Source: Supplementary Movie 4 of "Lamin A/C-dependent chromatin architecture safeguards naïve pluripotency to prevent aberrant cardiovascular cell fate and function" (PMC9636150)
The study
The authors remove lamin A/C (gene Lmna), a protein of the nuclear lamina, from mouse embryonic stem cells and from mice, and examine chromatin organization, heart cell differentiation and heart muscle cell function.

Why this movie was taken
It is one of four movies of spontaneously beating cardiomyocytes made from mouse embryonic stem cells by directed differentiation, in which cells are plated as a monolayer: control and Lmna−/− at day 8 (Movies 1 and 2) and at day 10 (Movies 3 and 4). This one is Lmna−/− at day 10. Single panel, greyscale transmitted light, no fluorescent marker visible, black bars at the sides. No clock, scale bar or label is printed. The methods describe beating movies taken at 100 frames/s with a 20× objective for at least 30 s, but for embryoid bodies; it is unsure whether this applies here. The file has 1410 frames but only about 141 distinct ones, so many are repeats.

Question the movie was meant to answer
How do cardiomyocytes without lamin A/C contract at day 10, in strength and rhythm, and what state is the culture in?

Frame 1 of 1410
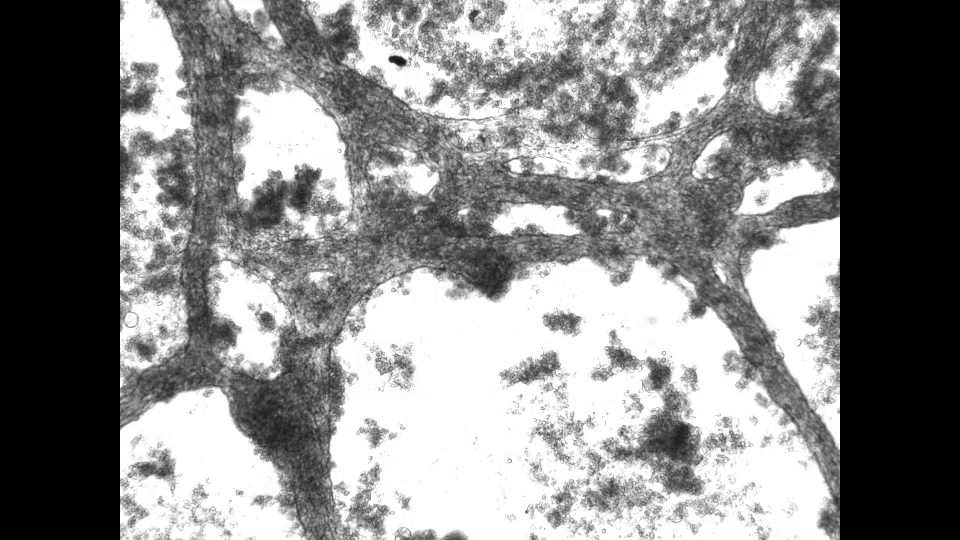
By day 10, these Lmna−/− cells no longer form an even sheet: they have gathered into thick multicellular cords that meet at broad junctions, with bare substrate between them. The cords' smooth, inward-curving edges and the lengthwise grain of their cells suggest tissue under tension, probably because contracting cells and their adhesions have pulled the plated monolayer into a net. Rounded, loosely clumped cells fill many gaps and are probably detached or dying, though transmitted light cannot confirm death, nor tell cardiomyocytes from other cell types within the cords.

In stem-cell-derived cardiomyocytes generally, immature cells depolarize spontaneously, calcium enters and triggers further release from the sarcoplasmic reticulum, and sarcomeres shorten. Gap junctions spread the excitation and adherens junctions transmit the force, so a connected net can beat as one. Lamin A/C normally stiffens the nucleus, links it to the cytoskeleton and helps hold silent chromatin at the nuclear edge; its loss could therefore alter cardiac gene timing, contractile force or rhythm.

The movie tests whether this tissue contracts strongly, regularly and together. One still frame cannot show beating or its phase, and without the control, neither the net nor the loose cells can be attributed to lamin loss.

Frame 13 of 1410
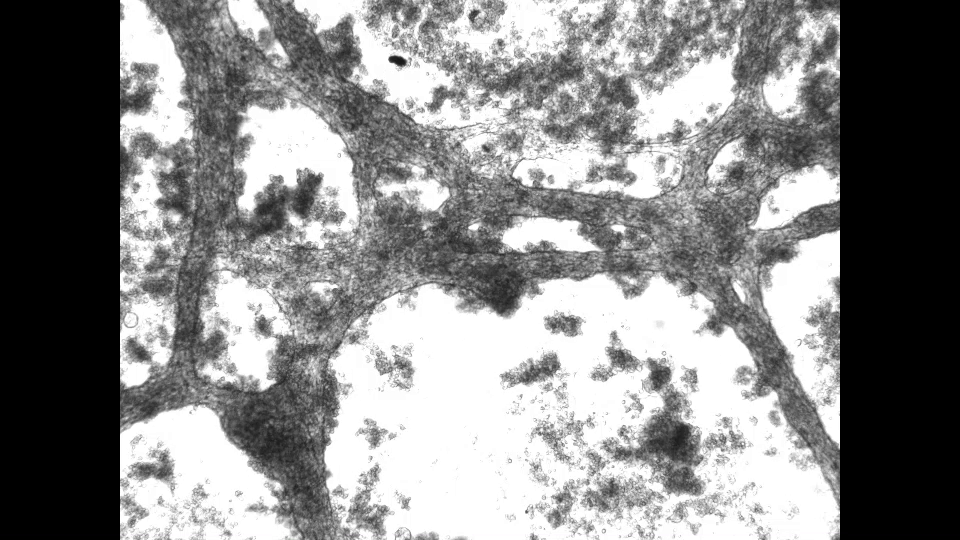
The net of cords is beating: within one distinct image, its connected parts shift together by up to about three-quarters of the lower central cord's width. The central cords and right junction swing the same way, toward the large open space below, while the lower left cord moves outward. Debris and distant clumps on the substrate stay in place, so the tissue moved, not the stage. Clumps attached to the cords ride along passively.

This coordinated shift shows that force crosses the junctions, as expected if actomyosin shortening in cardiomyocytes is passed on through cell–cell adhesions. It also suggests that the cords are only loosely held by the substrate. Shared excitation through gap junctions is likely but not shown, because a few active cords could drag the rest.

The span between left cord and right junction widens by about 3%, which could mean relaxation here or stronger pull from outside the field, so the phase is unsettled. Lamin-deficient tissue evidently can generate force, but rhythm and strength relative to control remain unknown.

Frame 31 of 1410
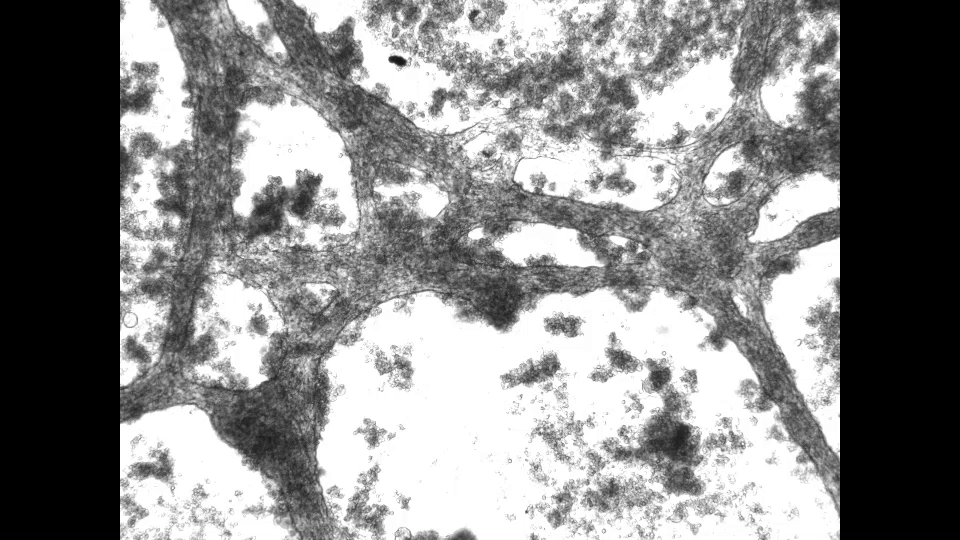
The beat's displacement has grown and is now levelling off. Over the first image step the middle of the net travels further toward the large open space, by roughly half the width of the lower central cord. Over the next the middle and the right junction together stop advancing and slip slightly back toward the left, while the upper left and left cords have already started to retreat.

The gaps show where the tissue gives. The long opening beneath the thin upper strands becomes much taller, because the strands hardly move while the tissue below does, so the connections between them are being stretched. Nearly every part of the net lengthens as it travels: left cord to right junction is about 5% longer than at the first image, and the descending right cord is longer too. Lengthening cords are not shortening cells, so this outward travel is probably relaxation of the cardiomyocytes within the net, though pull from tissue beyond the field would also stretch it. Either way the net behaves as an elastic load.

The left side's early return hints at uneven timing across the net. With so few distinct images per movement, neither beat rate nor conduction delay can be read.

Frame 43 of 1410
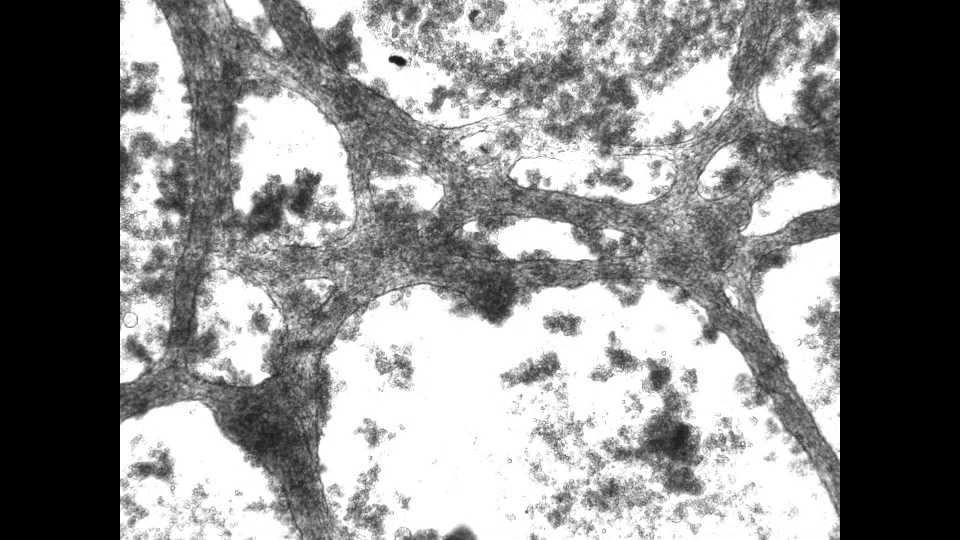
The net is now swinging back. The middle of the net, which had nearly stalled at the last image, retreats from the large open space by about a quarter of the lower cord's width, and the right junction with its descending cord retreats with it by the same amount. The left cords, which turned first, keep rising. The upper strands hardly move, so the opening beneath them loses some of the height it had gained, while debris and distant clumps on the substrate again stay still.

The net shortens as it returns: the span from left cord to right junction falls by about 1%. This slow shortening could be the start of contraction inside the net, as rising cytosolic calcium lets cross-bridges form, or recoil of stretched tissue if cardiomyocytes outside the field are relaxing. One small step cannot separate them. The outer edge of the right junction bows outward more, which fits local compression or slackening as the tissue there draws in.

The left side's earlier turn keeps uneven timing possible, but the middle and right junction give no sign of a delay between them here. The return looks incomplete so far, so one full beat cannot yet be measured.

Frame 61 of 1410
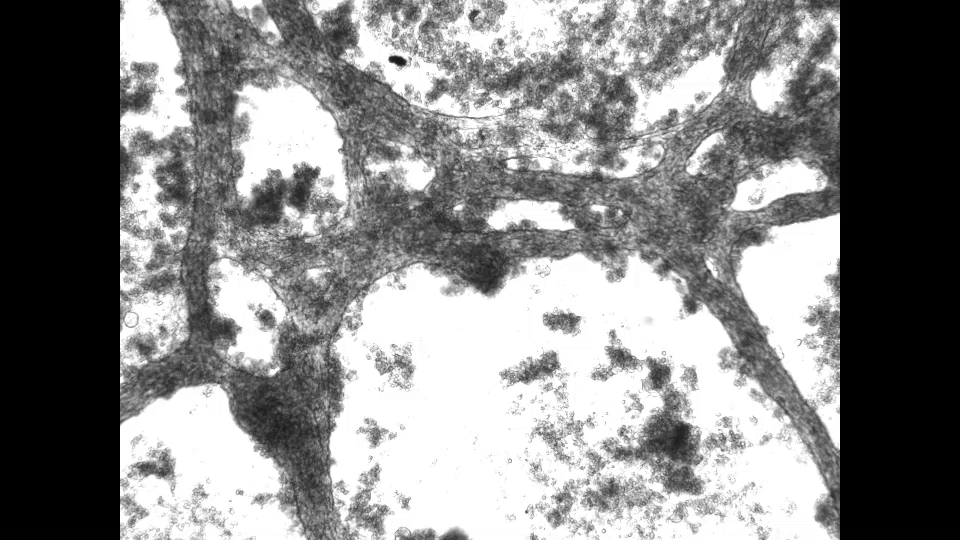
The net is now drawing in on itself, so active contraction within it looks more likely than before. The lower central cord travels upward by about its own width, the left cords rise, and the right junction shifts up and inward to meet them. The span from left cord to right junction falls by about 4%, and debris and distant clumps stay put. Elastic recoil as outside cords relax could also pull both sides in, but the net ends shorter than it was at the first image, so that image need not have been the resting state.

The movement is staggered from left to right. In the first image step the upper left cords make their whole jump and the middle rises most of its distance, which stretches the tissue between them slightly. In the second, the upper left cords are already falling back while the right junction makes most of its rise, levelling the sloping upper central cord. The opening under the thin strands collapses to a slit, and the one between the central cords narrows as well. The left side turned first earlier in the beat too. This order fits excitation spreading from the left, but tension arriving through a soft, stretchable net would look similar. Beat interval and conduction speed remain unreadable.

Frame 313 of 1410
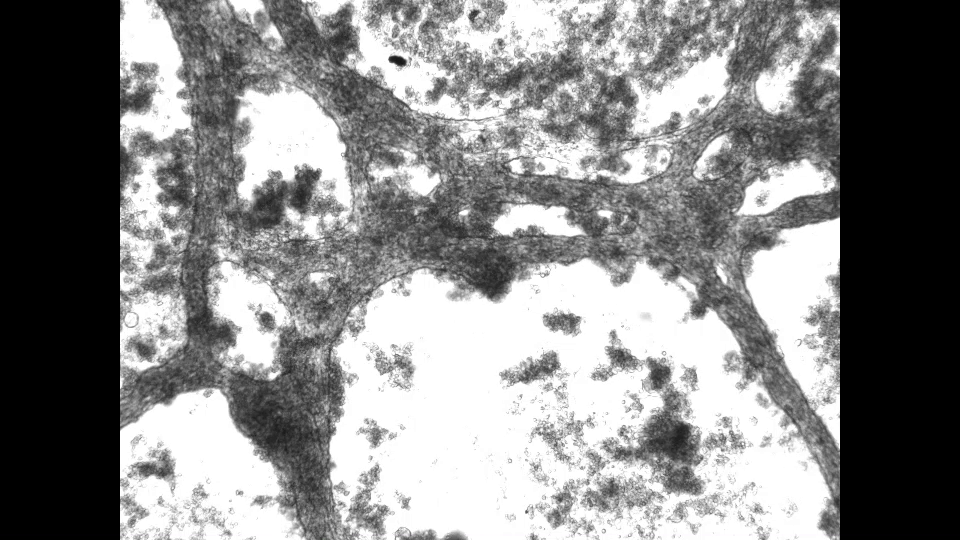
The cardiomyocytes keep driving the net through a repeating beat, and the tissue itself has not changed. The cords, junctions and openings are all still there, nothing has torn or let go, and debris and distant clumps remain in place. The current position differs from the last one only by phase, and nearly reproduces the first image.

One beat spans about 6.2 distinct images, and four beats in a row keep that interval to within about a tenth of an image. The middle of the net creeps slowly inward from its outward position, snaps inward within one or two images by about the lower cord's width, then returns outward over roughly three. A quick shortening followed by slower relaxation fits that shape, as expected when calcium rises fast and is cleared more slowly. The net is also longest when outward and about 8% shorter from left cord to right junction when inward, so the outward position is probably the relaxed end of the beat. The thin upper strands are drawn into a peak when the net is outward, so some outward pull remains possible.

The left cords again reach their inward limit before the middle, and the right junction last, about a tenth of a beat after them. The repeat makes chance unlikely but does not separate conduction from mechanical lag. The rhythm looks steady; true rate and comparison with control remain unknown.

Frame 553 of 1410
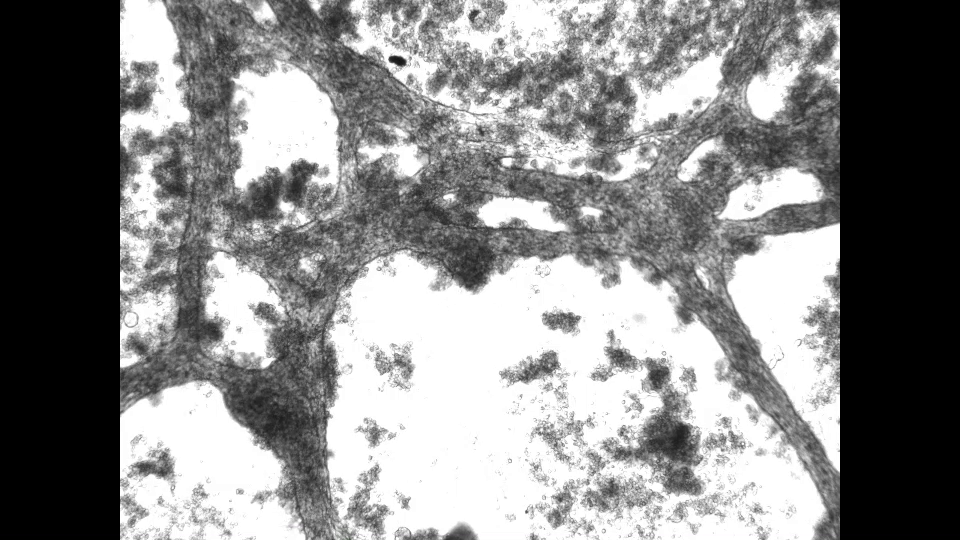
The lamin-deficient net is still beating with its structure intact: junctions, cords and openings persist, no attachment visibly fails, and debris and distant clumps keep their places. Repeated loading over this interval has not visibly weakened the cell–cell connections. Beats still span about 6.2 distinct images with the same reach, so rhythm and displacement are steady here, although displacement is not force.

The right junction jumps outward mostly within one image step, creeps further, lingers, then returns mostly in the final step. Because successive beats are caught at slightly different phases, their images together fill in the movement: the middle moves inward about one and a half times as fast as it returns, and the right junction about a quarter faster. A faster contraction than relaxation is therefore still the better reading, though the difference is modest on the right and absent at the lower left junction.

On the inward swing, the left-centre tissue and the right junction travel similar distances, the left-centre mostly upward and the right junction more sideways. The net is carried toward the upper left and at the same time narrows, by about 7% from left cord to right junction and about 4% between the middle and the right junction. Actomyosin shortening inside the net is probably combined with pull from upper-left tissue, which moves first in each beat, perhaps beyond view; recoil remains possible. Calcium or force measurements would be needed to separate these.

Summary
The Lmna−/− cells form a connected, beating net of thick cords with bare substrate between them. Cardiomyocytes within it probably shorten by calcium-triggered actomyosin contraction, and cell–cell adhesions pass the force along. From frames 1 to 22 the net travels outward and lengthens, then creeps back; by frame 61 it has drawn inward. This cycle repeats about 22 times through frame 1410, every 6.2 distinct images (about 62 file frames), with interval scatter of about 1% and no change in reach. Most of the net moves inward faster than it returns, by up to about one and a half times at the middle, and it is about 8% shorter from left cord to right junction when inward. Brief inward contraction from a longer, relaxed outward position is therefore the likelier reading, though outside pull and recoil remain possible. The outward position is not a flat rest, since the tissue creeps before each snap. Frame 313 nearly reproduces frame 1, and no tearing is visible to the end. Real time is unknown.

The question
Partly answered. Lamin-deficient tissue at day 10 beats spontaneously, regularly, without a skipped beat, and with large displacement: the middle swings by about one and a half widths of the lower central cord. The day-10 control movie differs on each point. Its cells form a continuous dense sheet with no bare net; patches of it move by only a few percent of the distance typical here; and it beats about every 11 images with a quick pulse, slower recovery and a still pause. If both movies were recorded at the same rate and scale, which is not stated, the mutant tissue beats nearly twice as often and has no comparable pause. The day-8 Lmna−/− movie already shows a net with loose clumps, so this state precedes day 10. Its images alternate almost every step, so undersampling could misstate rates. Larger displacement is not larger force, because a retracted net is held less by the substrate than a sheet. With one field per condition, the contrast cannot be assigned to lamin A/C loss alone, nor the loose cells called dead.

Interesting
First, the beat crosses the net in order: upper left and left cords move inward first, then the middle, then the right junction and its descending cord, about a tenth of a beat later (frames 43 to 61, repeated throughout). This could reflect conduction, a left-sided pacemaker region beyond view or viscoelastic delay. Confidence is high for the order and low for its cause. Fast calcium or voltage imaging with displacement tracking, with and without a myosin inhibitor, would separate them.

Second, loose clumps just below the lower central cord sway with each beat by up to about an eighth of the cord's travel, less with distance, while a debris speck and farther clumps stay still. That rules out stage vibration and leaves medium flow, a deformable matrix or fine unseen attachments. Confidence is high for the sway and low for its cause; tracer beads in medium and matrix would test this.

Third, the thin upper strands are pulled into a peak outward (frame 31) and flatten inward (frame 553), so they may be passive elastic tethers. Confidence is moderate. Staining for sarcomeres, fibroblasts and collagen, then laser-cutting a strand, would show their composition and load.

